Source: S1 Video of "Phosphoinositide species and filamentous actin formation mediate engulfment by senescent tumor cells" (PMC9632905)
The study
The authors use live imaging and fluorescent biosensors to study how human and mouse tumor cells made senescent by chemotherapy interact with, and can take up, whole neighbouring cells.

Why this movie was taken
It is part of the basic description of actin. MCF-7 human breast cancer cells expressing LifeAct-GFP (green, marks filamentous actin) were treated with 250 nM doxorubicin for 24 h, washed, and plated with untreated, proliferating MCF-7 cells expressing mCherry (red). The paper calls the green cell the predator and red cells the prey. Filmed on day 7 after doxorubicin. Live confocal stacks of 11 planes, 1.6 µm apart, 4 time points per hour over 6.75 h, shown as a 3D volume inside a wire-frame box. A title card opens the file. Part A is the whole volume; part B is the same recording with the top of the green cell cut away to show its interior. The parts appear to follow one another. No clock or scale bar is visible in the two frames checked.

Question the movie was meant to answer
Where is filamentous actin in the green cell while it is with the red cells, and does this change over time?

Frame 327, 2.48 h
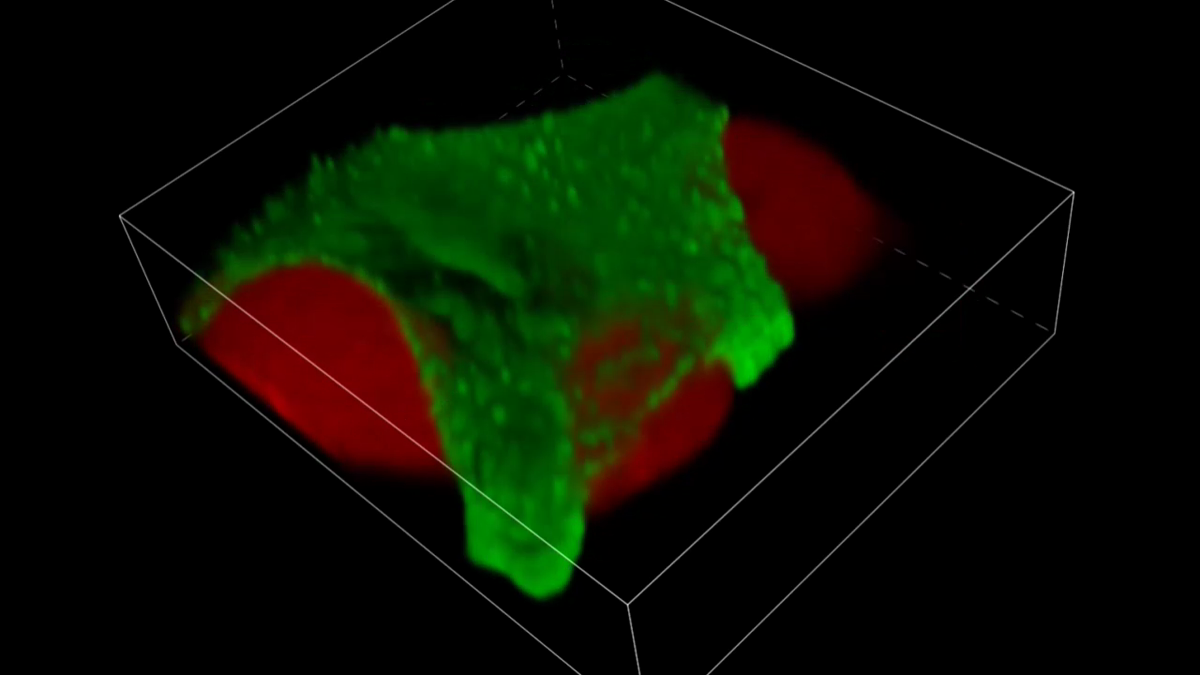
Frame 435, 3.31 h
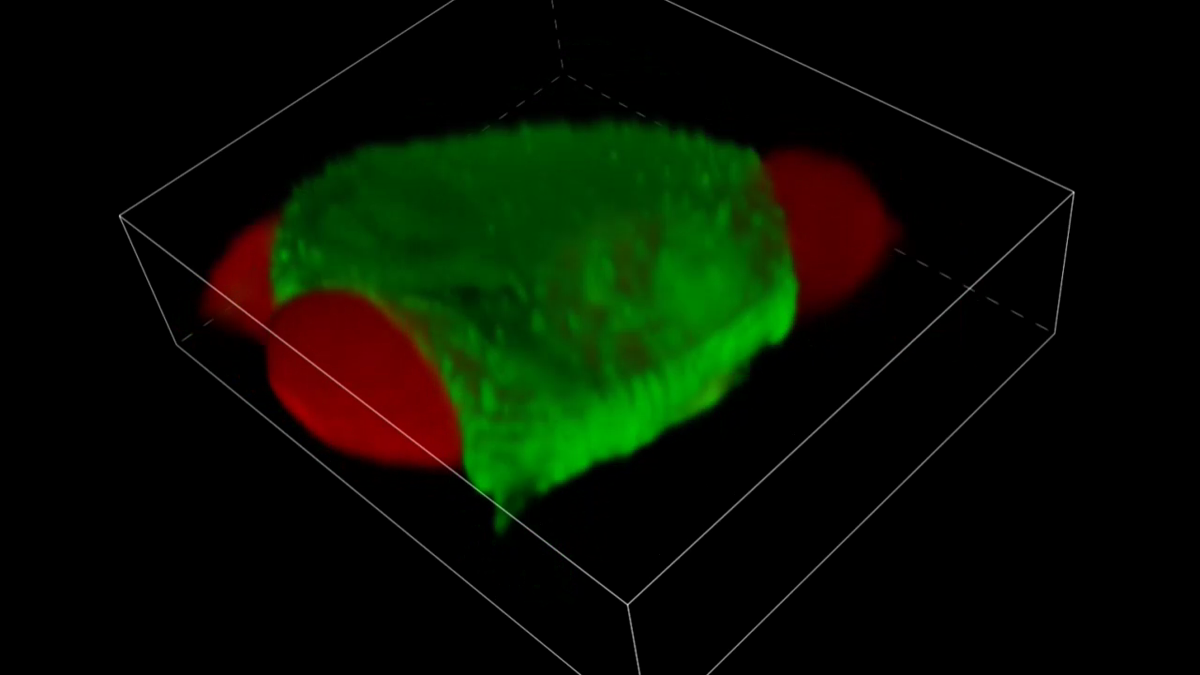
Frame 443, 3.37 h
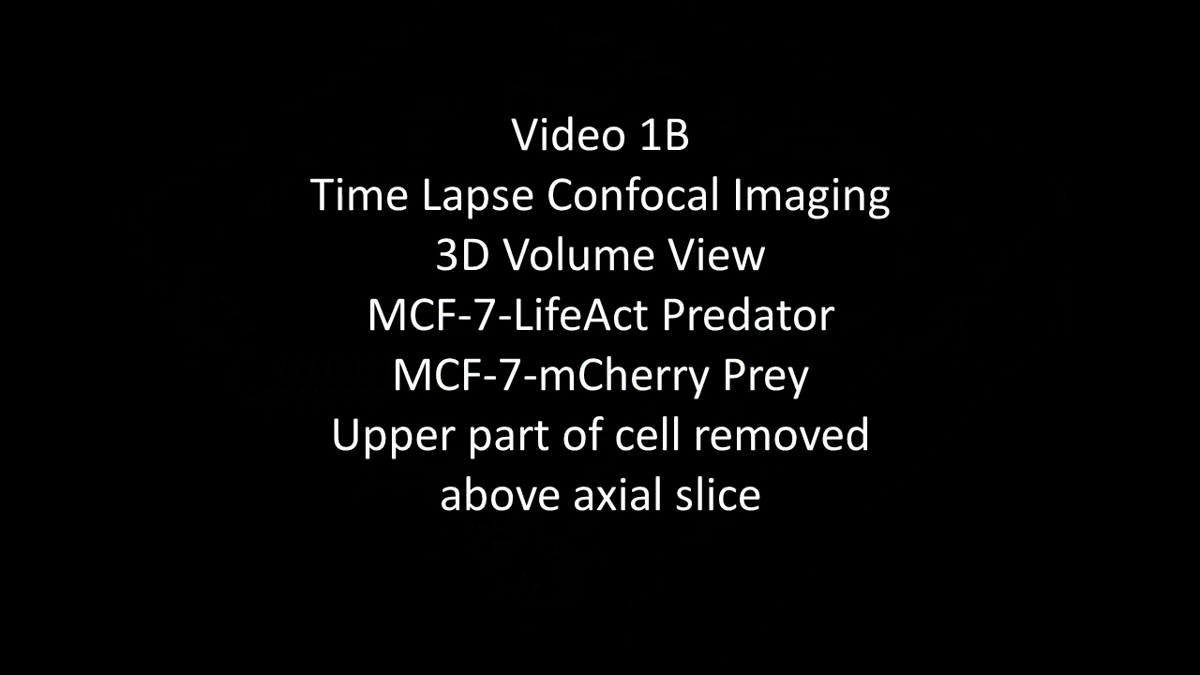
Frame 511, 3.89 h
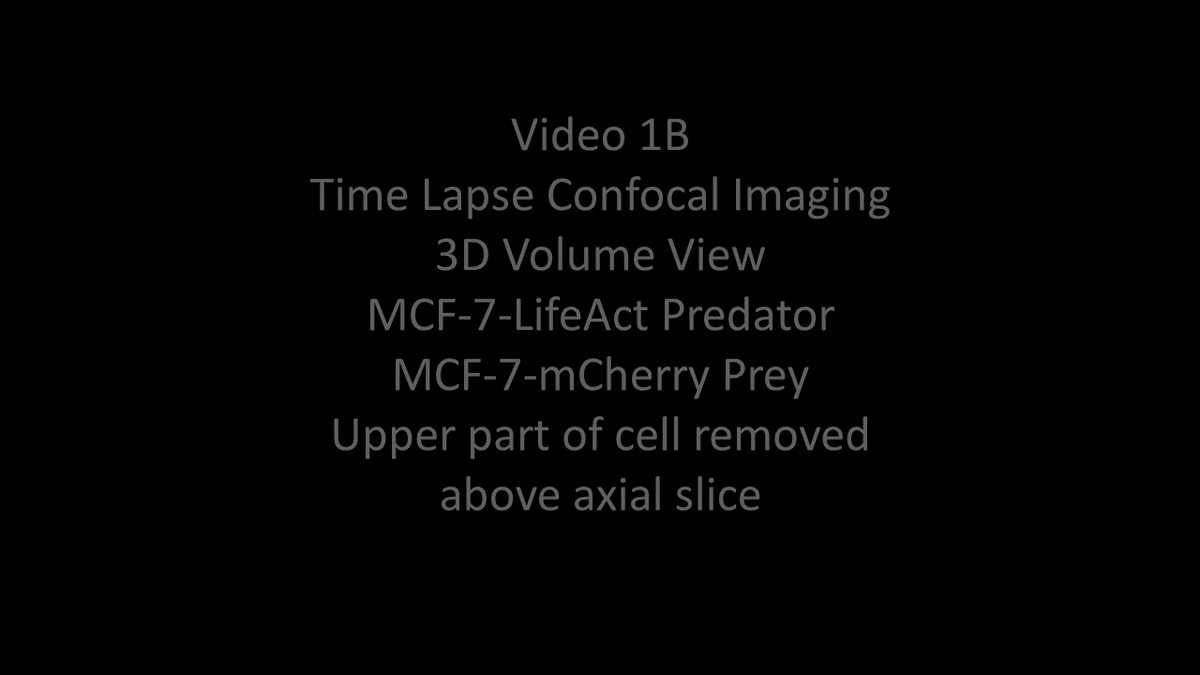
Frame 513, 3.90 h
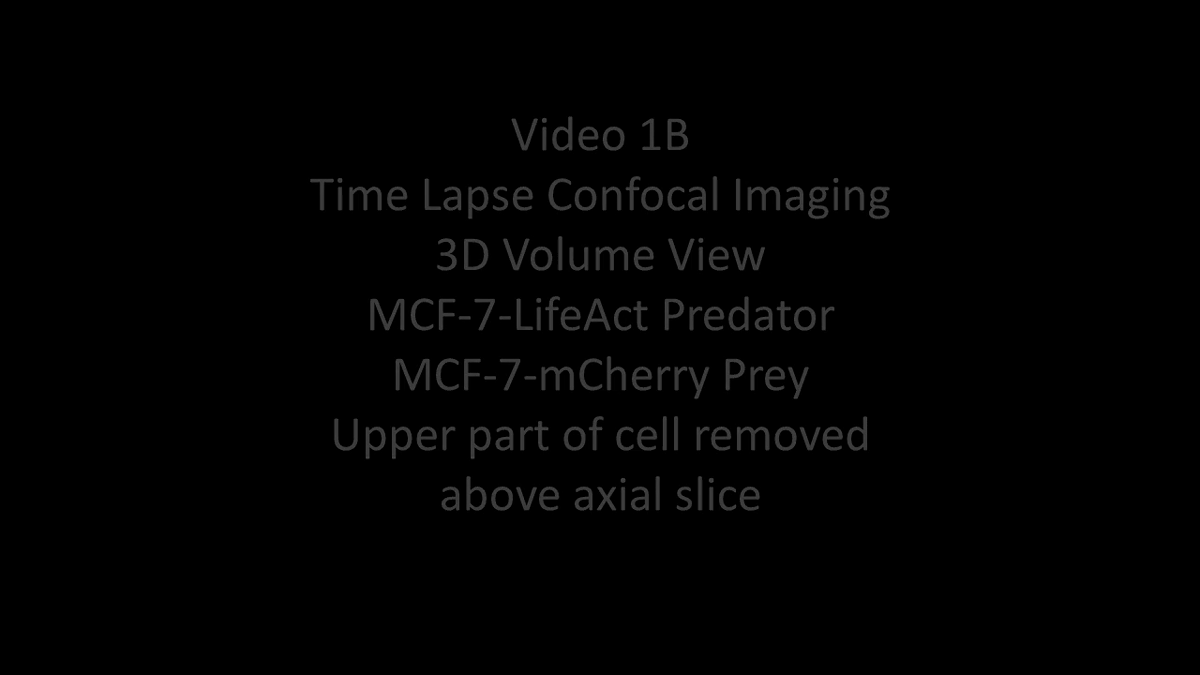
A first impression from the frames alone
The last exposed part of the neighbour slips in beneath a nearly stationary rim, after an earlier phase of rim advance. Seen in frames: until about 2.48 h the rim moves outward over a neighbour whose outer edge hardly moves. The exposed crescent then holds and disappears in three steps while the rim stays nearly still, and the rim thickens and extends only afterwards. The replay shows the same order at 5.93-6.55 h, as it must, because it is the same recording. Inference: the mechanism changes from zipper-like overtopping to inward pulling by the senescent cell or active contraction by the prey, so phagocytic-like and entosis-like steps could both contribute to one uptake.

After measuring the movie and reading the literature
Engulfed cell's free edge withdraws under halted overhang
In one covering event in one recording, a senescent cancer cell slid an overhanging sheet part-way across its neighbour and stopped; the neighbour's uncovered edge then drew back about 6 micrometres in 45 minutes while the sheet came down toward the dish.

Limits first: this is one covering event (1 of 1 covered prey, 1 recording). None of five other opened movies could test it. No myosin, adhesion, DNA or viability marker exists, so cause is untested.

A doxorubicin-treated senescent MCF-7 cell covers part of an untreated neighbour with an actin-labelled sheet. The first reader saw the last exposed crescent vanish under a nearly still rim and proposed a switch from zipper-like covering to pulling or prey contraction. The hour labels need correction: frames 327-435 are about 4.0-6.0 h.

In the images the exposed gap holds near 60 px until 4.75 h, then falls to 32 and 8 px, mostly because the prey edge moves. Oblique viewing could fake this, but parts A and B show the recording from cameras 8.6 degrees apart, recoverable from the wire box (0.3 px residual). Triangulated edges pass a control: the green foot falls on the dish.

From 2.25 to 3.75 h the rim advances unevenly by about 7.6 µm while the prey edge stays near 8.4-10.4 µm. The rim then halts horizontally. Between 4.5 and 5.25 h the prey edge withdraws from 9.8 to 3.9 µm, about three times its earlier 2 µm wandering, while the rim retreats slightly and comes down 1.7-2.8 µm depending on detector. It is near 1 µm by 5.75 h. Red appears on the cut face, about 10.7 µm up, at 5.0 h.

Several measurements limit this. The 5.25 h position rests on 2 or 6 of 9 lines. Weak red reappears at 5.4 and 4.9 µm afterwards, and a streak persists, so closure is not shown. Descent and withdrawal overlap; their order is unresolved. Before 2.25 h the rim moved inward and the prey edge also withdrew. Some cut-face red existed earlier, mostly seen through dim green. The left prey shifted 8 px at 5.25 h, and green area did not shrink from 4.0 to 5.5 h.

The best account is the paper's own overtopping-to-rounding step, with prey-edge withdrawal overlapping rim descent. The paper's drawings place rounding after 100% coverage (Fig 1L, S3 Fig), while its text allows 10-90% overtopping; here withdrawal starts before full coverage. I found no edge tracking in the passages read. Prey contraction, including mitotic entry known in MCF-7, and predator squeezing, as in macrophage cup closure, remain open. What is new is a measured 3D description of one event, not a mechanism. Raw stacks, more events, prey actin and DNA labels, and myosin loss in one partner would decide.

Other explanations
1. Rim advance covers the rest. Against: the rim moves slightly inward while the prey edge withdraws 5.7-5.9 µm. For: the rim descends 1.7-2.8 µm in the same steps, so descent contributes to the covering. As main cause 0.1.
2. Oblique-view or rendering artefact. Against: two views, three thresholds, box fit 0.3 px, dish control. For: an 8.6-degree baseline on a compressed rendering; rim heights differ by about 1 µm between detectors; few lines at 5.25 h. 0.08.
3. Drift. Against: static box; rear margin 22-30 px and left-prey lower edge 26-28 px through 4.0-5.0 h. For: an 8 px left-prey shift at 5.25 h, far below the prey's 44 px. 0.03.
4. Prey contracts by itself (mitotic or entosis-like). For: proliferating prey; MCF-7 are internalised around mitosis by adherent neighbours (PMC5505699). Against: the source states engulfment was unrelated to entosis, citing earlier work. No DNA label; not excluded.
5. Predator pulls or squeezes. For: bright actin beside the prey and a thickened rim. Against: brightest after withdrawal began; no loss of green projected area from 4.0 to 5.5 h. No force data; not excluded.
6. Dying or detaching prey: no viability marker; not excluded.

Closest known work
Nearest: PMC9632905 (source, opened). Same: overtopping, prey rounding, internalization. Left as new: in one event, separate 3D positions of rim and prey edge, showing withdrawal starting before full coverage and overlapping rim descent.
PMC5505699 (opened in passages): mitotic de-adhesion and rounding let an adherent cell, including MCF-7, enter a neighbour. Differs: host not senescent; no overtopping sheet in the passages read.
PMC8585483 (opened in passages): macrophage cups squeeze targets; myosin-II acts in late cup closure. Differs: macrophages, free opsonised beads.
Search abstracts only: PMC3791455 (macrophages lift surface-bound bacteria), PMC12524069, PMC9102690, PMC4091095 (entosis driven by the inner cell).

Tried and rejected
Single-view rim tracking alone: mixes height with outward motion and makes the late rim appear to extend about 30 px when triangulation gives mainly descent. Green-threshold rim detection before 3.5 h: mostly fails over the dim sheet; a red-exposure step was used. Prey-edge heights before 2 h in a check: invalid, search window clipped. Right prey as drift control: too variable. Withdrawn from my first version: that the prey 'moves inward' as a whole, that the rim drops only after the prey has gone, and that cut-face red was absent throughout the earlier period.

